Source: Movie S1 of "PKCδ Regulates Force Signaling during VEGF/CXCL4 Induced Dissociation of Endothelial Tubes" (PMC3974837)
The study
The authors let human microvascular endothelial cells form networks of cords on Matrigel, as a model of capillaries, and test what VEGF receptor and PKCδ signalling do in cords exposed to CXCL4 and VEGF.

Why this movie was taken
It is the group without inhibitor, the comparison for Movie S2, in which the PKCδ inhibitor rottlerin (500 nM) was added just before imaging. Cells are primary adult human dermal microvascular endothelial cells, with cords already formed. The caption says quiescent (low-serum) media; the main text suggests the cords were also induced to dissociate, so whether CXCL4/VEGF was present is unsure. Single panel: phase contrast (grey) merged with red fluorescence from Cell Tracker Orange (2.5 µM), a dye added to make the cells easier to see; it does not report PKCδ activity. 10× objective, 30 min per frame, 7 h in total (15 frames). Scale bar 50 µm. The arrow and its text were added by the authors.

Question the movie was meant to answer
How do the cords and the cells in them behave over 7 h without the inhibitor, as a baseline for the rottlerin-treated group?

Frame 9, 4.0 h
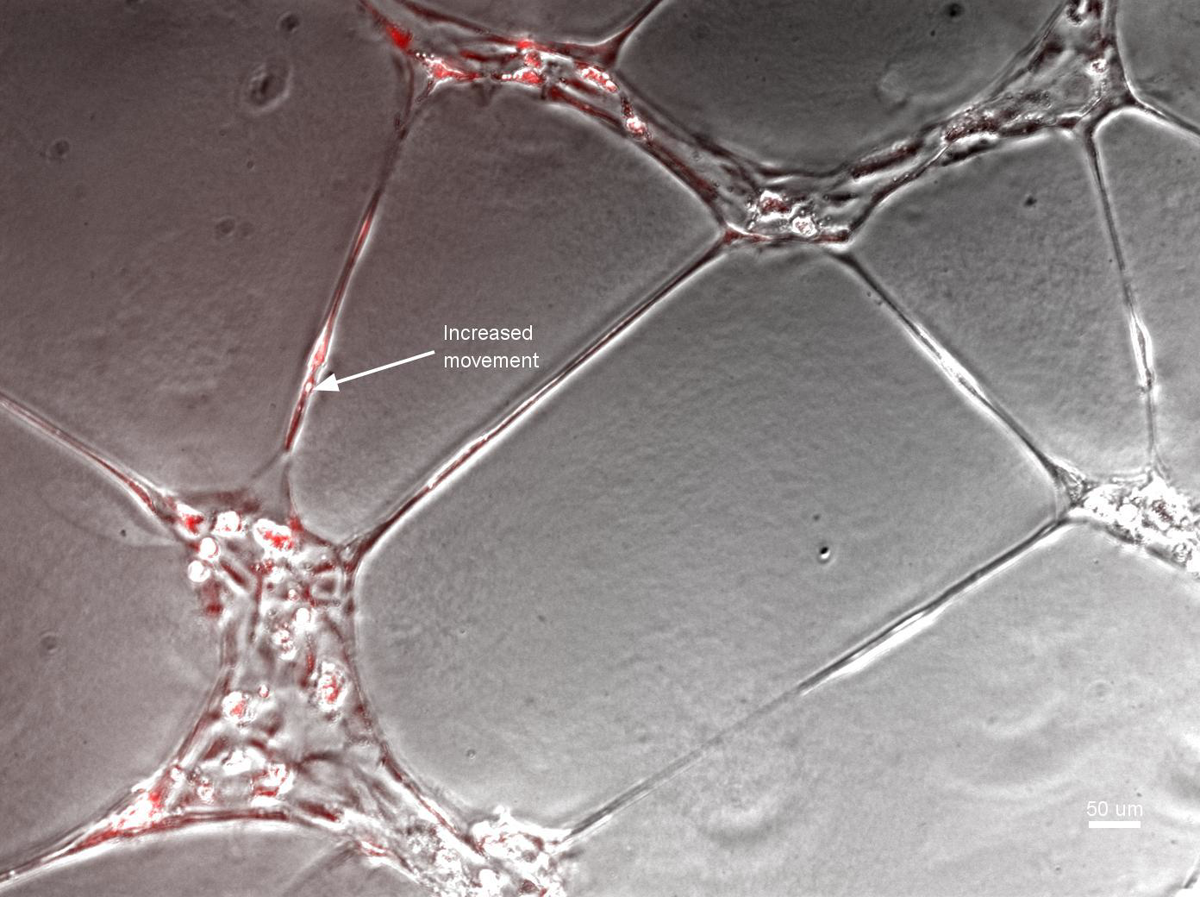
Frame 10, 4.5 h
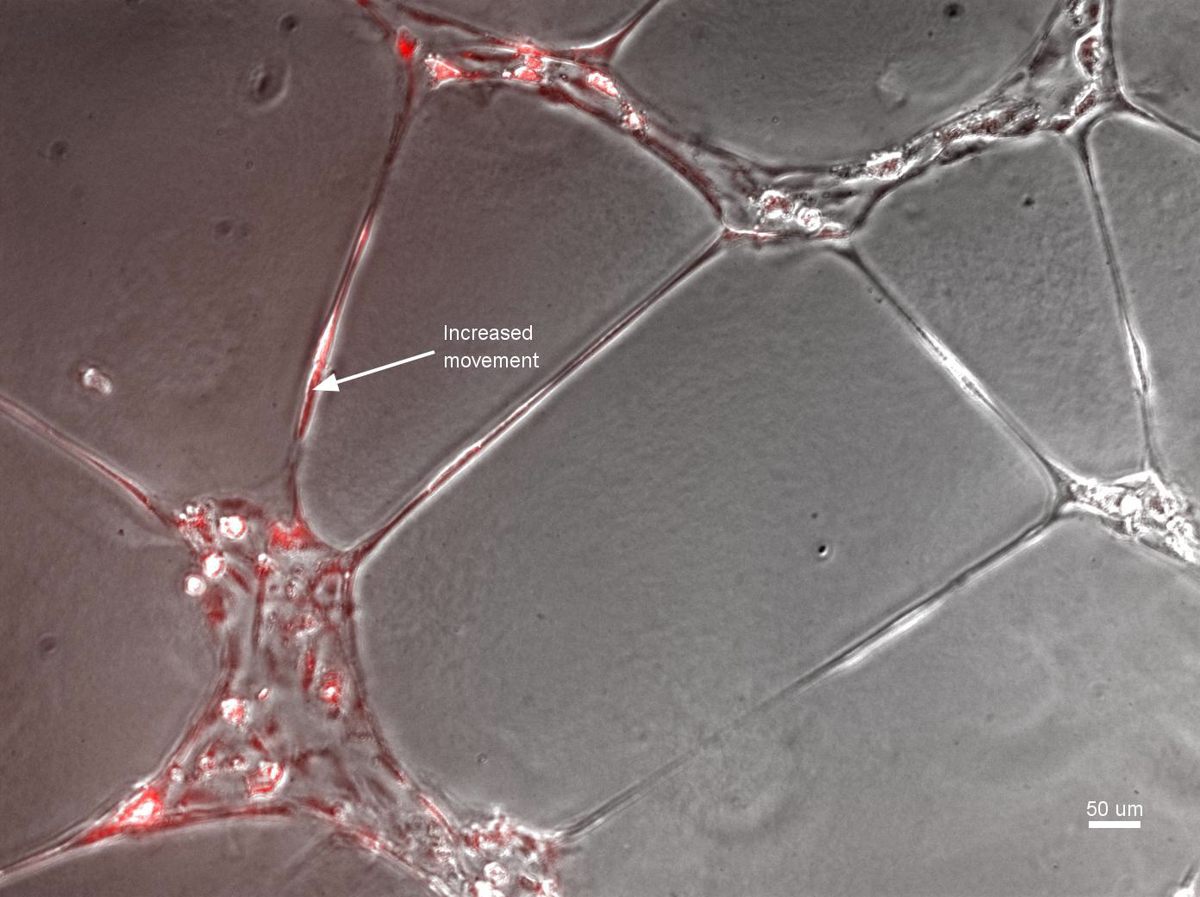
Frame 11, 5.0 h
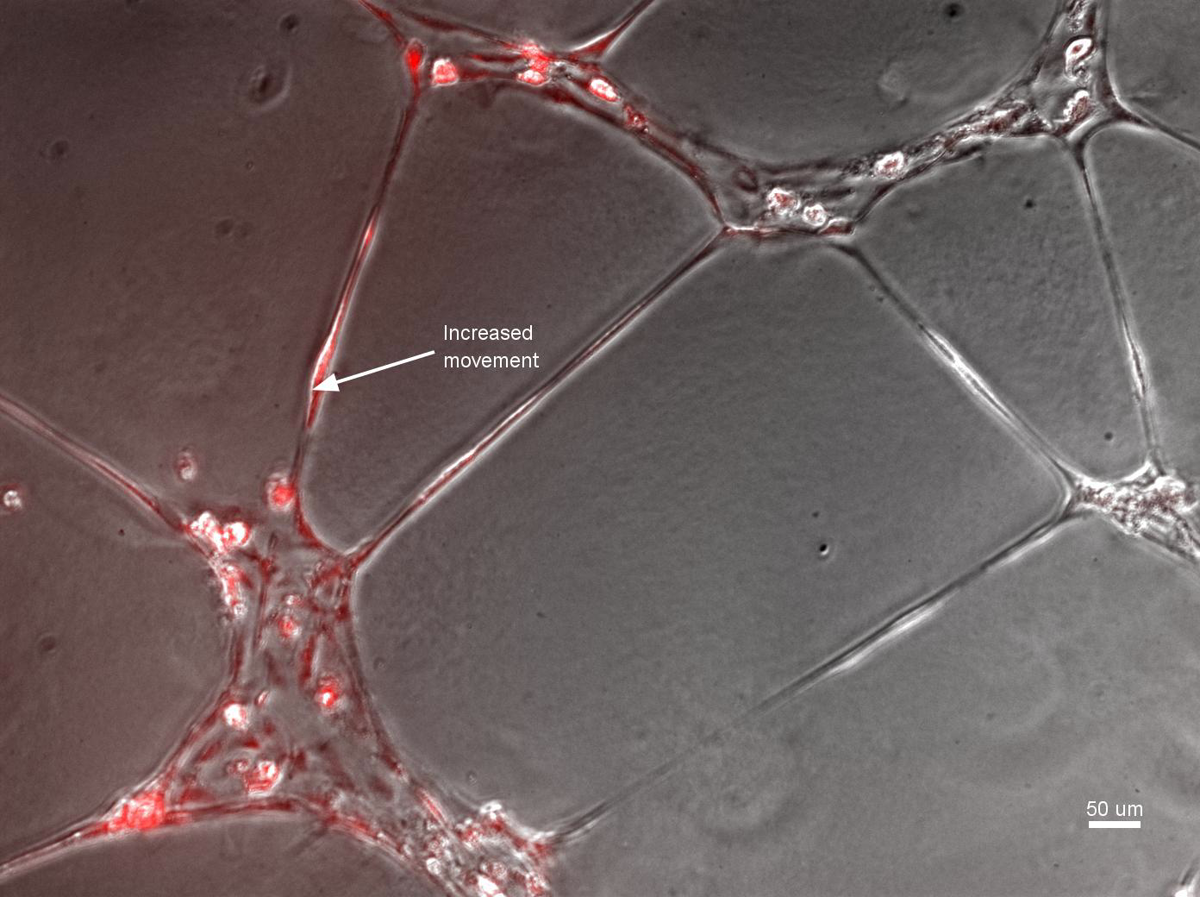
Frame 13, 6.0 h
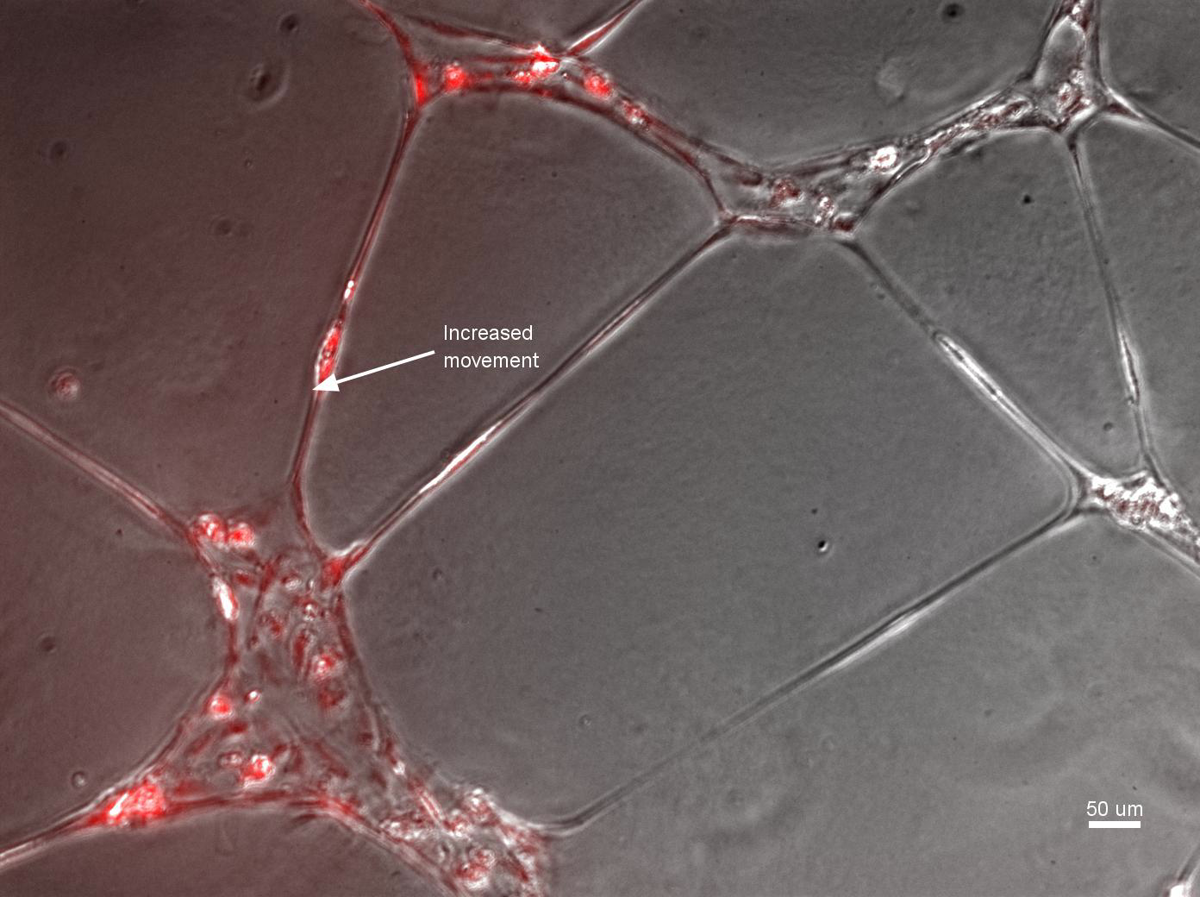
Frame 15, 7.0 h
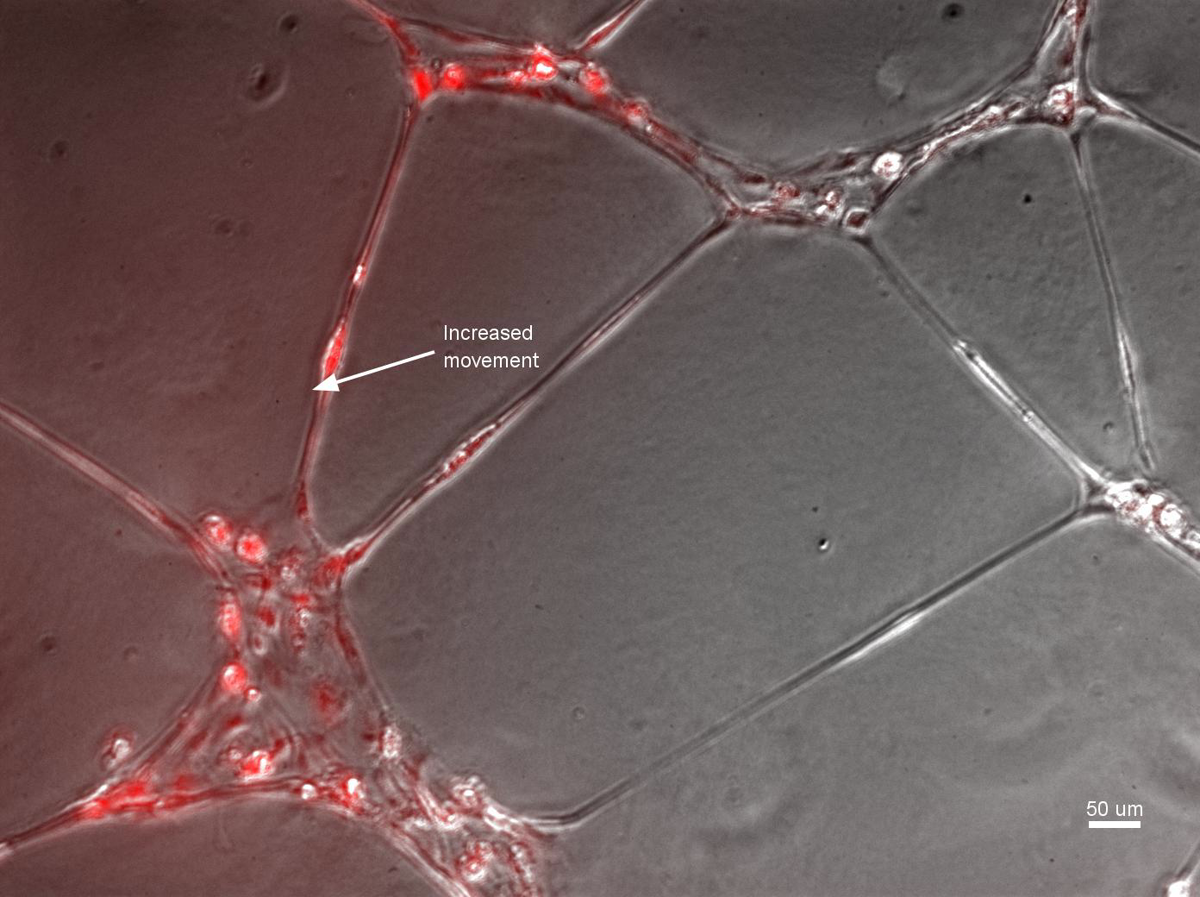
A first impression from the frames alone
Cords change from fairly even strands to one compact body per bridge with pale, thin strand on either side. Early on, the thicker cords look fairly uniform along their length. From about 3.5-4 h, one phase-bright spindle becomes prominent in each, and the rest of the cord looks thin and pale; in the cord from the upper central node to the right node, the part above the spindle is a faint translucent band by 5.5-7 h. The thinnest bridge already had this form. Inference: cells withdraw into compact bodies while the load passes to fine processes or to a pulled-out strand of matrix. In regressing vessels, empty basement-membrane sleeves are known to outlast the endothelium. A matrix strand could explain why no main bridge breaks although cells round and retract. The notes assume cells carry the load throughout.

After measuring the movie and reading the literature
Retreating cells leave pale strands joining the network
In a cord network on gel, cells in some bridges pull back into compact bodies and leave pale strands that still join the network; whether those strands are gel or thin remains of cells was not tested.

What was not tested comes first. These files hold no membrane, actin or matrix stain and no cut, so what the pale strands are made of, and whether they carry load, stays open. The dye gives a partial and mixed answer, in two cords only.

What is seen is firm. Five bridges were traced. Four change over seven hours from fairly even cords to compact bodies with pale strand beside them; the thinnest had that form already. The unevenness of contrast within single frames rises from 0.10-0.24 to peaks of 0.48-0.76. A fixed dark dot keeps its contrast, so focus drift is unlikely. In three of the five a discrete cell end leaves a pale strand behind it. In the arrowed cord that end moves about 25 um per hour. The diagonal cord is weaker: its pale fraction peaks at 0.27 and falls to 0.02 at the end. Stretching as nodes shrink may explain part of it.

The same event is seen in one cord with rottlerin, where most other cords stay covered, and in one HMEC-1 cord in quiescent medium. It is not clear in the short CXCL4/VEGF movie. So in these single cords it occurred without added CXCL4/VEGF, and with the inhibitor present; conditions cannot be compared.

Are the strands matrix? Just after the cell end leaves in the arrowed cord, dye over background falls from 39-51 to 3-5; in the diagonal cord it falls from 25 to 5 and stays low. But in the arrowed cord it returns to 25-33, about a fifth to a third of the body signal, more than a general gain change would give. Thin cytoplasm, returning cells or released dye could do this. I hold mainly matrix at about 55%, cell remnants or re-covering at about 33%. Continuity is measured in three bridges; in two, the faintest spot is no stronger than gel texture, though both look joined.

The source paper plots cord displacement and notes gel deformation and rounded cells, but in none of its five figures or text reports vacated strands. The nearest paper opened treats Matrigel networks as a plastically remodelled cell-matrix composite under tension; empty basement-membrane sleeves are known in regressed vessels. What is left is the live sight of cell ends leaving a standing strand within hours: a new case of a known kind. Staining for membrane, F-actin and laminin, then a laser cut, would decide it.

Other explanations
1. Thin cytoplasm, retraction fibres, or cells spreading back along the strand: about 33%. For: dye returns in A; double-edged strand late in A and D. Against: dye near zero right after withdrawal in A and low in B. Returning cells after a bare phase, or released dye sticking to the strand, could also explain A.
2. Passive stretching and thinning of an intact cell cord: about 9% as main cause, likely contributor. For: cords lengthen; B has no discrete end and may be this. Against: discrete ends in A, C, D and S3.
3. Focus, halo or brightness change: about 3%. For: frame 9 rescaling, soft lower half of E. Against: stable dot, body and pale strand within one frame, moving ends.
Stress or death from low serum, dye or light may cause the withdrawal; not separable here.

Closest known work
Nearest opened: PMC6834294 (passages): contractile cells tear and plastically remodel a cell-Matrigel composite into a network, with tension shown by puncture; there cells and ECM move together. Left as new: cell ends seen moving off while a strand remains. The classic it cites (Vernon et al 1992, traction reorganising basement membrane matrix into networks) was not opened and may already describe such strands.
PMC6863948 (passages): acellular collagen IV sleeves after vessel regression in rat cornea at 30 days, partly occupied sleeves at 7 days. Same: matrix outlasting cells. Differs: in vivo, days, stained; here hours, unstained.
PMC6327038 (abstract only): cell forces reorganise matrix during network assembly; no withdrawal in the abstract.

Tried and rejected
Dye in C, D and E: at background, uninformative. Centreline jumps between strand edges and follows the authors' arrow in A, which also affects the red body values near the arrow; single values there are approximate. The first dot window missed the dot, fixed in a check. My earlier claims that all five bridges are shown unbroken, and that returning red might be only rising background, did not survive a check. No claim on rottlerin or CXCL4/VEGF.

